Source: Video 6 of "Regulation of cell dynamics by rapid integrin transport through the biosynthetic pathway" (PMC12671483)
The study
The authors follow newly made integrin α5 in cultured human U2OS cells using the RUSH system. The tagged integrin is held in the endoplasmic reticulum by a hook protein until biotin is added, which releases it as a synchronized wave.

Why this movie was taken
It images delivery at the cell surface. Integrin α5 carries pHluorin, a pH-sensitive GFP that is dark in acidic secretory vesicles and fluoresces once exposed at the cell surface. Cells sit on a fibronectin-coated surface and are imaged by TIRF, which shows only the zone next to the coverslip. Left panel: RUSH-α5-pHluorin, shown in inverted grey (darker means more signal). Right panel: ratiometric image, each frame divided by the previous one, on a purple-to-yellow scale; yellow spots mark sudden local increases, read as exocytosis events. One frame per 10 s; printed clock 00:10 to 29:00 (min:s). The paper times events from biotin release, and it is unclear whether the clock starts at that moment. Scale bar 20 µm according to the caption.

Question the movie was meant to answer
When and where does released integrin α5 appear on the lower surface of the cell?

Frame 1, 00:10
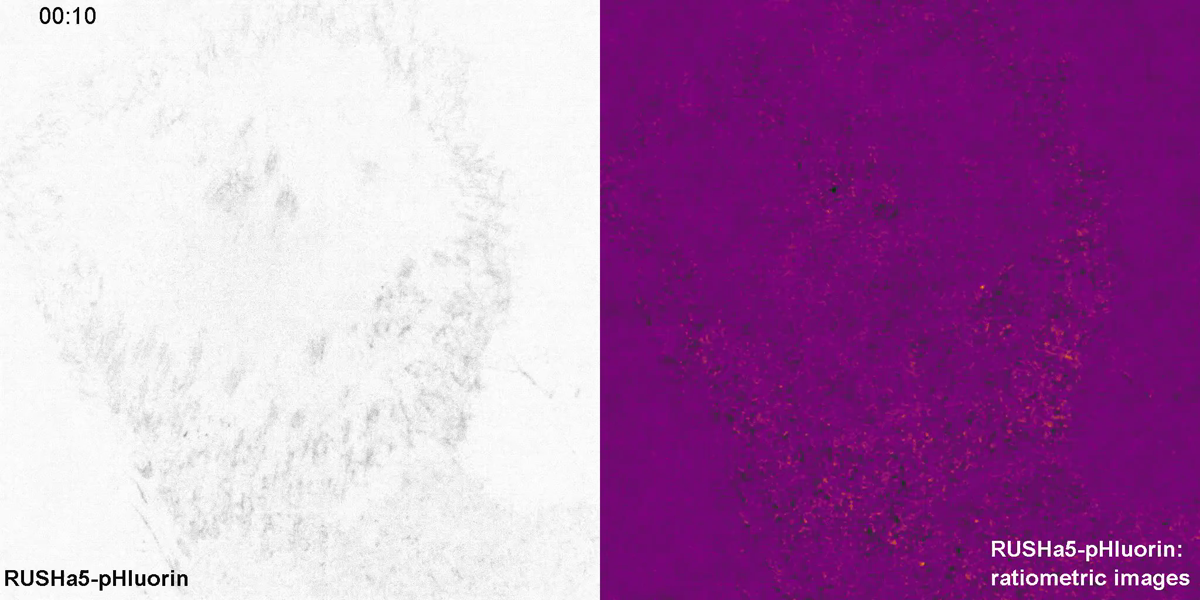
Integrin α5 pairs with β1 in the ER to form the main fibronectin receptor, which passes through the Golgi and travels in carriers to the plasma membrane. There it binds fibronectin outside the cell and couples through talin to actin inside, building adhesions. Here RUSH synchronizes that route: biotin frees the hooked α5, and its pHluorin, which faces the vesicle lumen, is quenched in acidic carriers and lights up when fusion exposes it to neutral medium. The experiment asks whether fusion sites are scattered over the lower membrane or concentrated near adhesions.

At this point the cell is well spread and has little α5-pHluorin at its base. The weak signal lies mostly in short, elongated patches around the periphery, many pointing roughly outward, with a few under the cell centre. Their shape and placement suggest adhesions already holding some tagged α5, probably from leaky retention or delivery before the movie began, though no adhesion marker confirms this. ER is near neutral, so hooked α5 could also contribute wherever ER lies close to the coverslip. The ratio panel shows fine, low-amplitude speckle mainly over the same peripheral zone, much of it probably noise in dim signal, and no clear burst of exocytosis.

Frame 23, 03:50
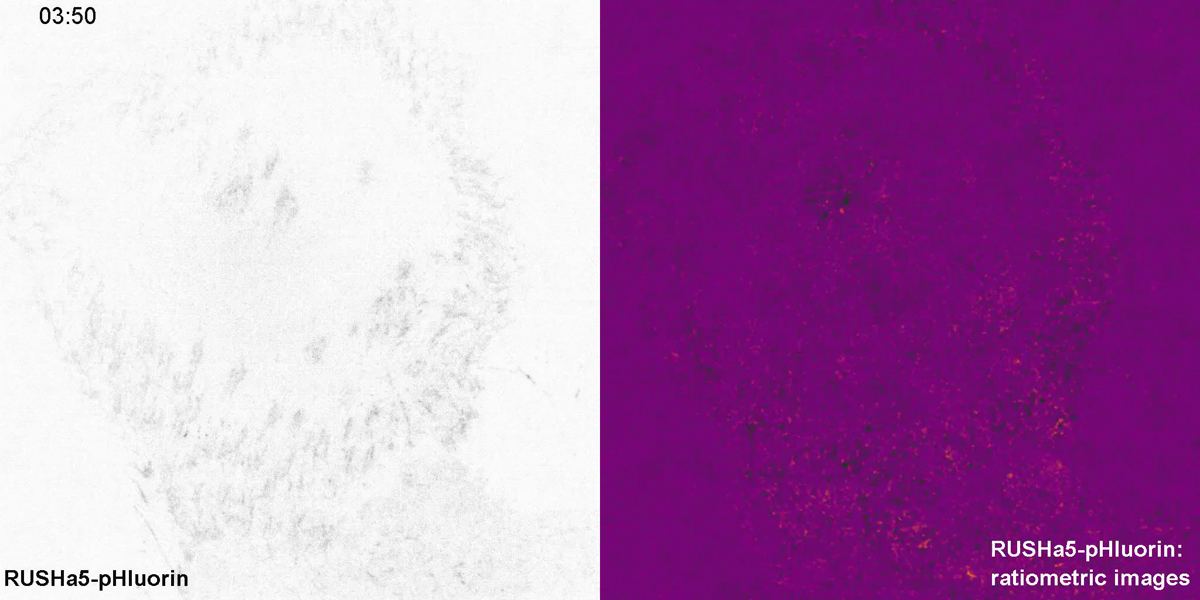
Bulk delivery of α5 to the lower surface has not begun, and most of the released integrin is probably still in the ER or on its way to and through the Golgi. The base of the cell gains no net pHluorin over these nearly four minutes; the patches even dim by a few per cent, probably from bleaching. In HeLa cells, a RUSH cargo reached the Golgi within about 10 min of biotin and was mostly secreted by about 35 min (PMC6605799), so a lag is expected if the clock starts near biotin addition.

The elongated patches persist and keep their outward orientation, as integrin anchored to fibronectin in adhesions would, with at most a slight inward creep of the central ones. ER tubules usually rearrange within seconds to minutes, so this persistence makes ER a less likely source of the patches, though not of the diffuse haze.

A few isolated ratio spots stand out briefly, under the cell centre and at the edge at 01:20, beside the inner patches around 02:00 and under the centre again at 03:20. They could be single carriers fusing, perhaps with leaked or recycled α5, but they are too few to show a preferred site.

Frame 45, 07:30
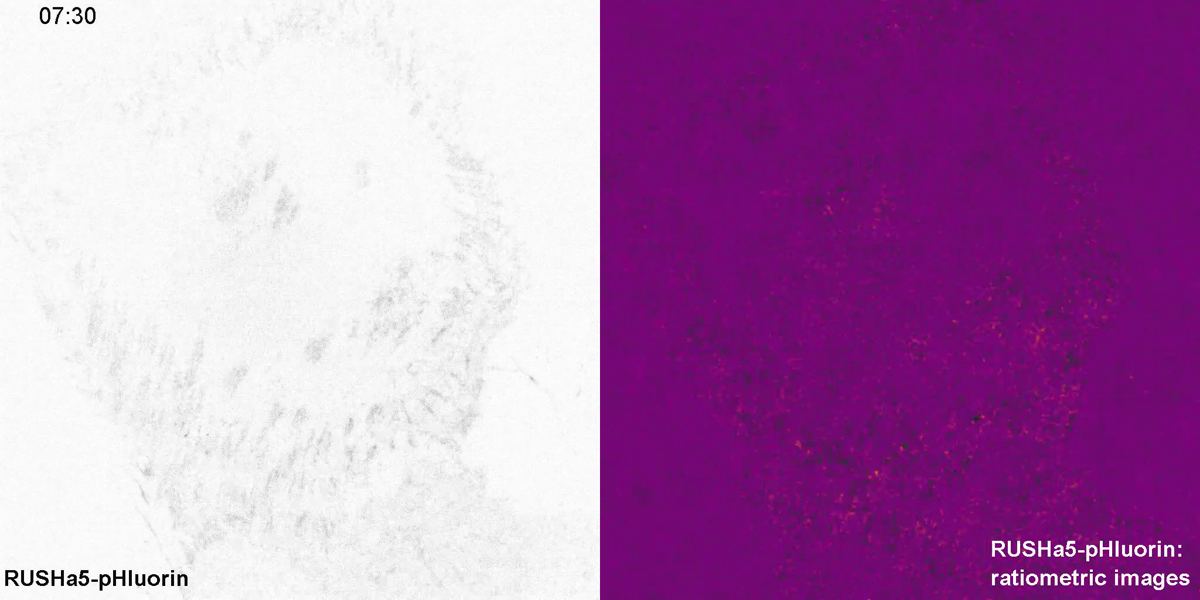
The cell is still in the lag before bulk delivery: the lower membrane has gained no α5-pHluorin by 07:30, so most of the released integrin is probably still inside the secretory pathway. The dark lumen of acidic carriers would hide any that are already approaching the surface.

The central patches stay intact but are not fixed: since the start they have crept slowly away from the far margin, while the lower corner shows no matching drift. Adhesions that hold together while sliding are still the best explanation for the weak early signal. In other work α5β1 bound to fibronectin is pulled from peripheral focal adhesions toward the cell centre to form fibrillar adhesions (PMC9462884), and these patches may be doing the same, so the α5 in them was probably in place before the new wave. Some patches at the cell edge also change outline slightly, perhaps because adhesions there are remodelling.

A few brief ratio spots appear beside the inner peripheral patches around 05:00 and at the central patches at 06:20. They could be isolated fusions, but no increase in their frequency follows. The broader ratio rise over many patches at 06:20 is gone by 06:30; such shared flicker fits small focus or illumination changes better than synchronized exocytosis.

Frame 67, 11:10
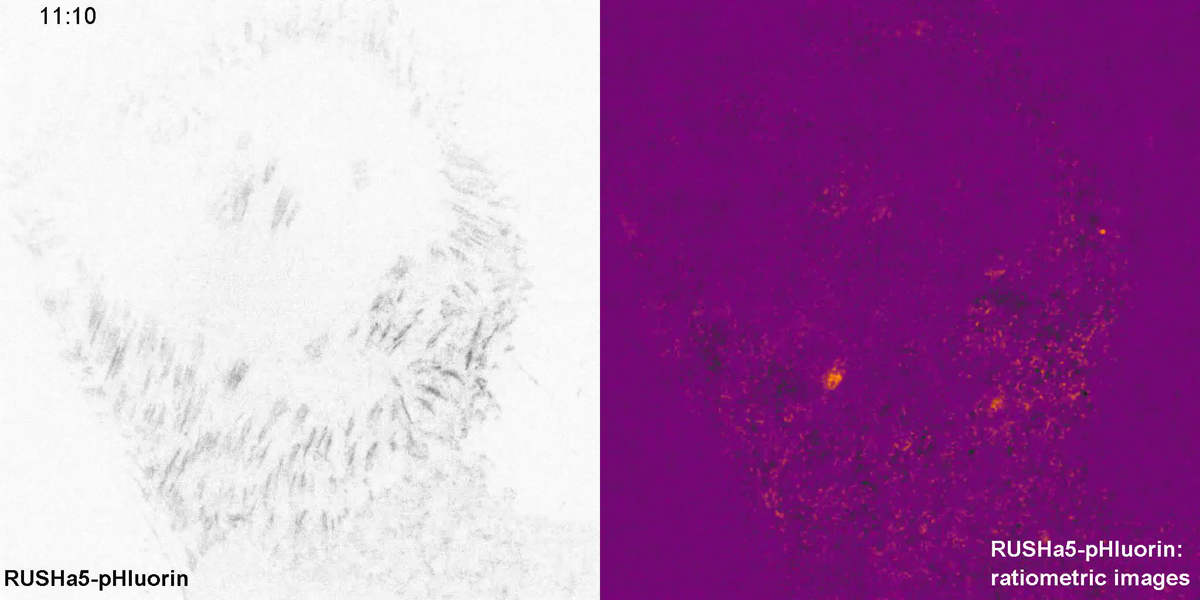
Delivery of α5 to the lower surface has begun: carriers appear to be fusing, and the adhesion-like patches are gaining exposed α5-pHluorin. A compact spot appears beside one lateral zone at 08:20, and the first strong ratio burst near the opposite lateral edge at 08:40. Both edges burst by 09:10–09:20, and a central and an inner patch follow at 10:30 and 11:10. Most bursts lie at or beside existing patches. By 11:10 the lower and lateral patches hold roughly half to two-thirds more signal than at 07:30, while the central patches gain about a fifth and the far margin and the membrane between patches hardly change.

Such selective gain suggests delivery near adhesions, with fibronectin capturing α5, though α5 inserted elsewhere could also diffuse in and be trapped. At the 08:40 site the signal nearly doubles and stays up for over a minute, as expected if some α5 is captured close by. The same site bursts again, more strongly, at 09:50 and dips at 10:00, probably as newly exposed α5 disperses. Better focus cannot explain isolated bursts. The broader burst at 11:10 covers much of one patch, perhaps α5 spreading after fusion.

If the clock starts near biotin addition, arrival at about 8–11 minutes is only slightly earlier than in a companion TIRF recording of RUSH-α5, where the edge signal rises at about 12 minutes after biotin. In another companion recording α5 is in Golgi-like clusters by 7 minutes, so a fast route through the Golgi would be possible; a Golgi-bypassing route is untested here.

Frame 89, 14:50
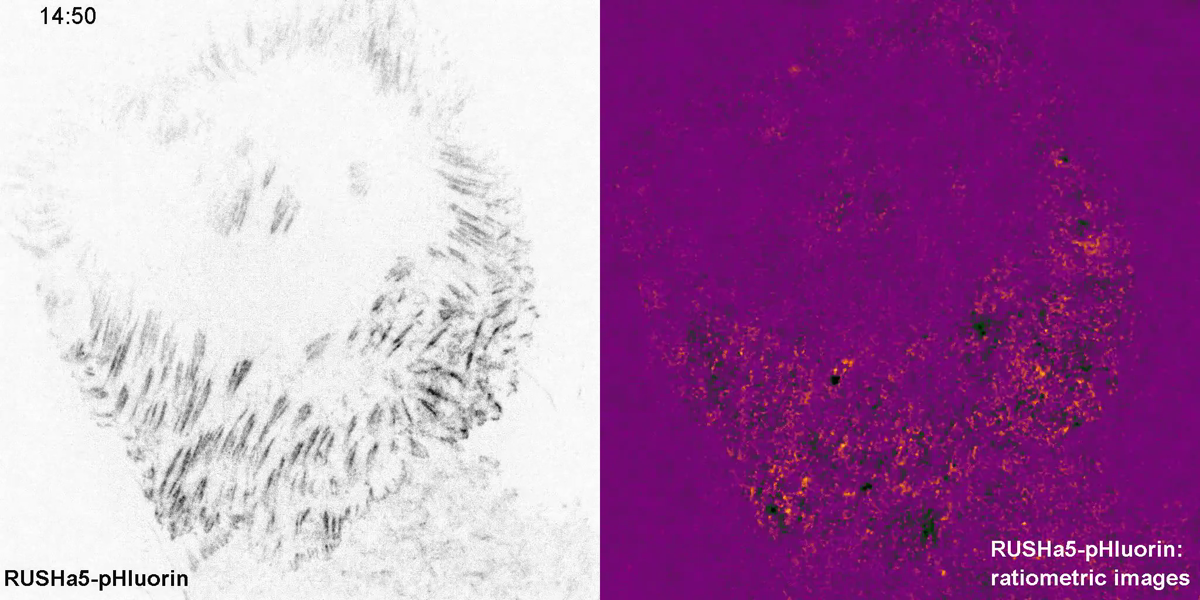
Delivery has moved from first arrivals into a sustained phase, and the adhesion-like patches accumulate exposed α5 at a steady pace, so that the lower and lateral zones hold about twice as much at 14:50 as at 11:10. Fusion-like bursts recur at the lateral zones from 11:50, reach the far margin by 12:40 and the lateral edge at 13:40. The central patches gain about half as much, and the membrane between them stays pale. Lasting gain in particular patches argues against a focus change.

One inner patch seems to be served repeatedly. After its first burst at 11:10 it receives a strong compact one at 11:30, a broader one at 13:10 and another strong one at 14:40, each at a slightly different point along the patch. The dips at 13:40, 14:10 and 14:50 fall between or just after such bursts, so they mark exposed α5 leaving the fusion point rather than fusions themselves. At 14:50 the 14:40 site has become a dark core with a bright flank, as expected if α5 is spreading sideways; this makes dispersal likelier than re-internalization. The broader rise around one lateral site at 12:20 fits such spreading too. Fibronectin probably then traps some α5 in adhesions, so fusion near them and capture after diffusion may both contribute.

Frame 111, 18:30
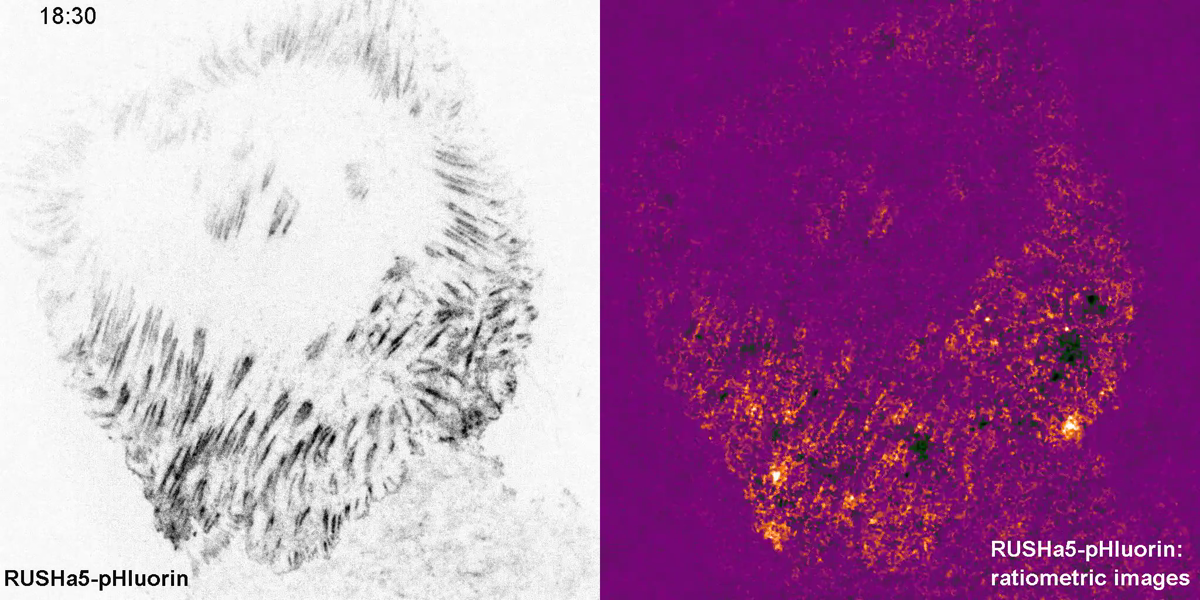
Delivery continues at a steady pace: strong fusion-like bursts become more frequent, while the lower and lateral zones gain exposed α5 about as fast as in the previous minutes. The most striking single event is under the cell centre. At 15:50 a carrier, or several together, bursts over one central patch and more than doubles its signal in one frame, while the neighbouring central patch does not change. Nearly half of the extra signal is still there a minute later, so adhesions under the centre can receive α5 directly and keep part of it.

Most other bursts are peripheral: at the lower corner and several lateral sites at 16:40, in the lower band at 17:00, and strongly at the lower corner and lower lateral edge at 18:30. The opposite margin, which had received little, gets two at 17:20 and another at 17:50. The 17:20 spot is gone by 17:50, which fits α5 being inserted and then spreading within half a minute. The wider ratio dips at 16:40 and 18:30 probably mark similar dispersal after fusions just before.

By 18:30 haze fills some gaps between the lateral patches, so α5 there may be arriving faster than adhesions capture it. The central and far-margin patches meanwhile slide slowly toward the cell interior, whereas the lower and outer lateral patches hardly move, so α5 is being added to adhesions that are themselves on the move. The bare membrane under the centre stays pale. The broad ratio rise at 18:30 also touches the central patches, so focus or illumination may contribute.

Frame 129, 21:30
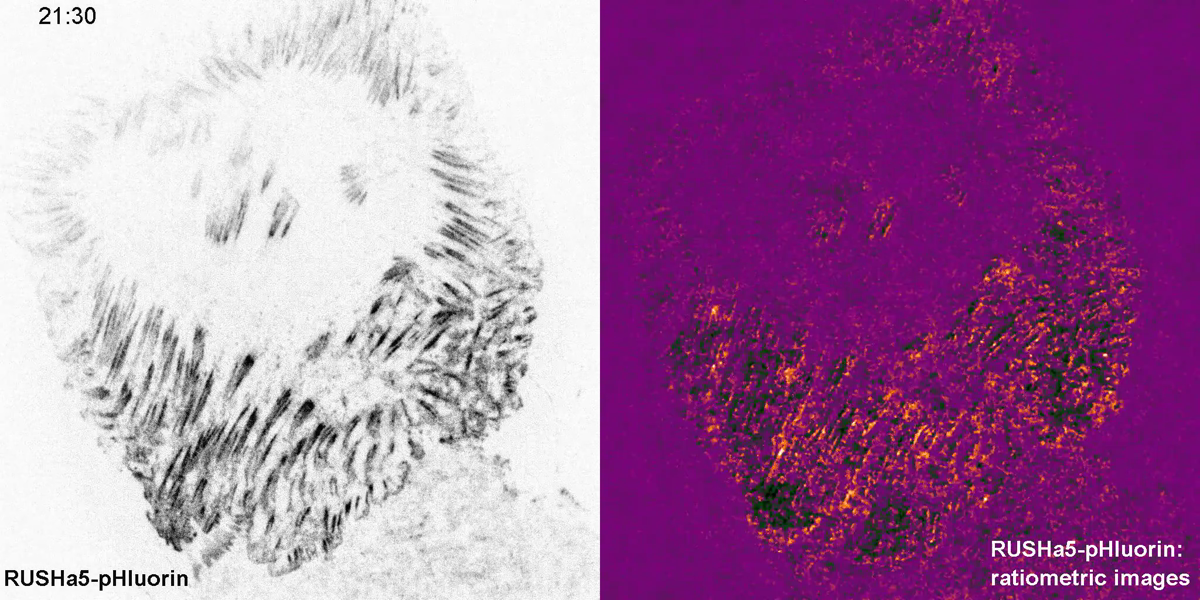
Delivery of α5 continues, still mainly into the lower and lateral adhesion zones but reaching other regions too. Compact fusion-like bursts appear in both zones at 19:00 and recur in the lower band at 19:30 and 20:00. In the lateral zone bursts fall on or very near one place at 19:00, 19:10 and 19:50, which hints at a favoured site. A strong burst at the lower edge at 19:40 becomes a round dark dip by 19:50, and a lateral burst at 20:30 has a broad halo, both consistent with exposed α5 spreading. Isolated bursts also reach the far margin at 18:40, 19:10 and 21:00, and one appears on the upper part of a central patch at 21:00, so the membrane under the cell centre is used again, though rarely.

The established patches strengthen at much the same pace as before. Over these three minutes the lower and lateral zones gain about 20–25%, the central patches about 30% and the far margin about 40%, so capture still outpaces loss everywhere, and proportionally most where delivery came late. The far-margin and central patches keep creeping inward while the lower and outer lateral ones stay put.

At 21:30 strong bursts are scarce, while broad dips cover the lower corner and lateral edge. α5 inserted just before may be dispersing there, though one frame cannot show that delivery is slowing. The paired bright and dark patch edges at 20:00 and 21:30 appear across the whole cell and fit a slight image shift, which is distinct from the slow sliding.

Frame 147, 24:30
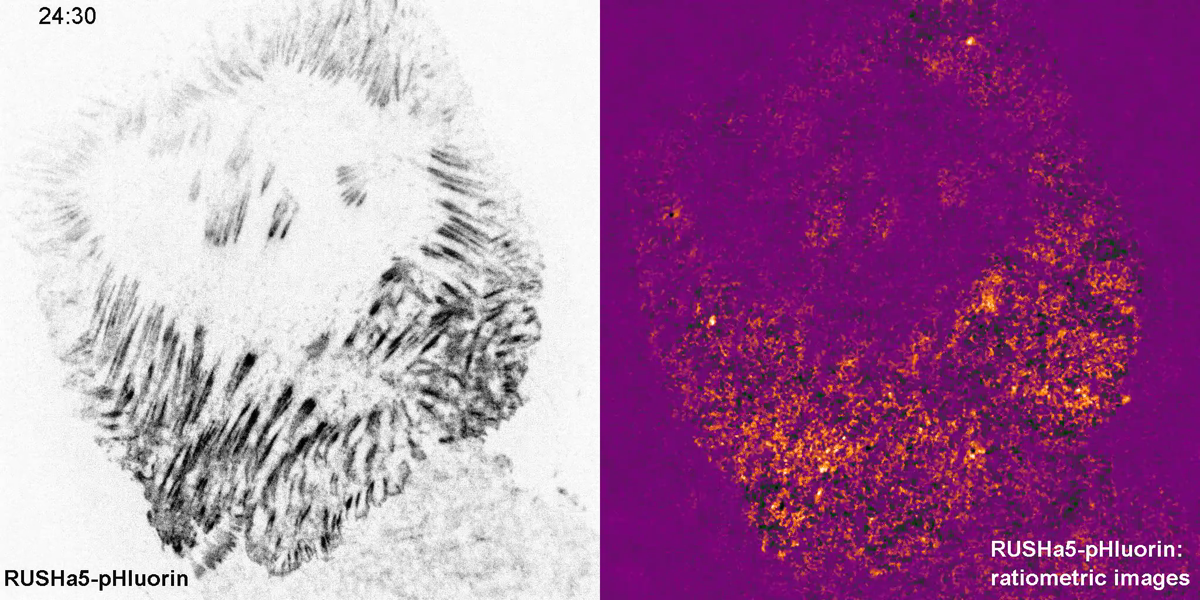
Delivery has not run down. The scarcity of strong bursts at 21:30 was momentary, and carriers still fuse mainly in the lower and lateral adhesion zones. A compact burst with a halo appears in the inner lower band at 23:00, and the lateral zone bursts at 23:30 and very strongly at 24:00, when most of the surrounding zone is dipping, so that event is clearly local. The far margin also receives isolated bursts at 22:00, 22:50, 23:00 and 24:30, while the membrane under the cell centre gets only faint ones at its patches, near 23:20 and 24:00.

By 24:30 the lower and lateral patches hold about a fifth more exposed α5 than at 21:30, and the gaps between them look fuller, consistent with insertion outpacing capture. Part of this step may be optical, because the broad fall at 24:00 and rise at 24:30 span the whole cell at once. The lower corner dims more than its surroundings from 21:30 to 22:00 but has regained most of that by 22:10. So quick a recovery argues against lasting internalization; the membrane there may lift slightly from the coverslip and settle again, and fresh bursts at 22:10 may add to the recovery.

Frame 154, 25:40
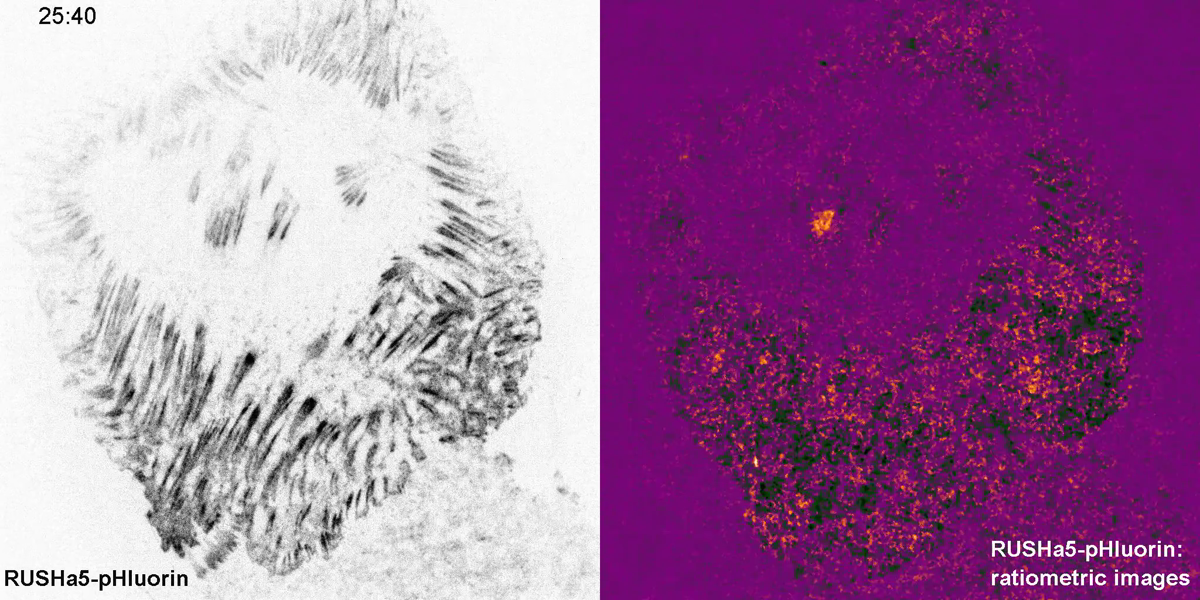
Carriers keep delivering α5, and this minute shows clearly how it disperses after fusion. In the inner lower band, a close pair of bursts at 25:10 becomes dark-cored spots by 25:20 and a broader dip by 25:30. A second burst at 25:20 has a dark core by 25:30, with a brighter fringe beside it. This sequence strengthens the case for α5 leaving the fusion point and spreading sideways within 10–20 s, with fibronectin probably trapping some of it in nearby adhesions. The compact lateral-margin spot at 24:30 likewise broadens by 24:40, though continued fusion there could contribute.

At 25:40 the central patch that burst at 15:50 brightens again, by nearly half, while its neighbours do not and the periphery mostly dims, so a focus change is unlikely. This fits a second delivery at or near the same central adhesion, with α5 already spread over part of it. The peripheral patches end the interval about 10% dimmer than at 24:30. Because this dimming is shared across separate zones it is probably optical flicker, and it does not establish that delivery is ending.

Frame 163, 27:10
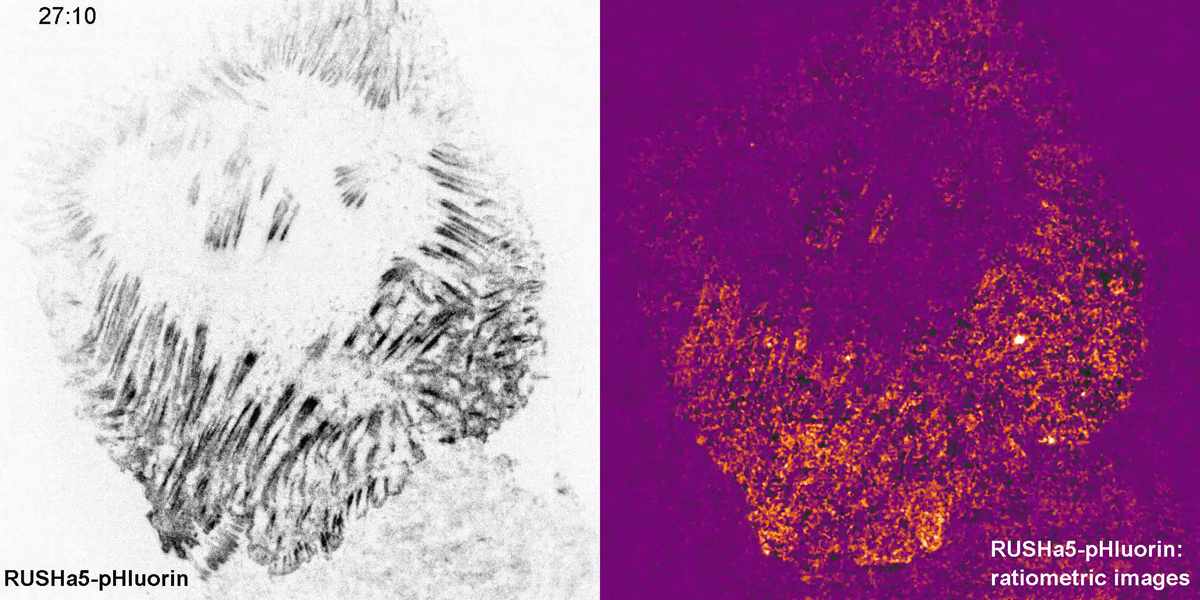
Carriers are still delivering α5 mainly to the lower and lateral adhesion zones, so the dimming at 25:40 did not mark the end of delivery. A cluster of fusion-like bursts lights the lateral margin at 25:50, and at 26:00 a larger, broad burst spreads over the inner lateral patches; by 26:10 much of that zone is dipping. Single bursts follow in the lower corner region and lateral zone at 26:20, in the lower band's flank at 26:30, at the lateral zone's inner edge at 26:40, and in that zone and at its lower border at 27:10. The 26:30 and 26:40 sites each become a compact dip one frame later. This fits α5 leaving the fusion point within about 10 s, although brief fusion followed by resealing and re-acidification could look similar.

The central patch that brightened at 25:40 dips by 25:50 and is back at its earlier level within about a minute, so most of that α5 spread away or was lost rather than being captured, unlike the 15:50 delivery, which left a lasting gain. A neighbouring central patch gets a small burst at 26:10, and the weakly labelled margins away from the main zones get isolated ones at 25:50, 26:10 and 26:50.

Established patches dim slightly further until 26:20 and then recover to a little above their 25:40 level. The broad rise at 27:10 also reaches the far margin, so it is probably partly optical.

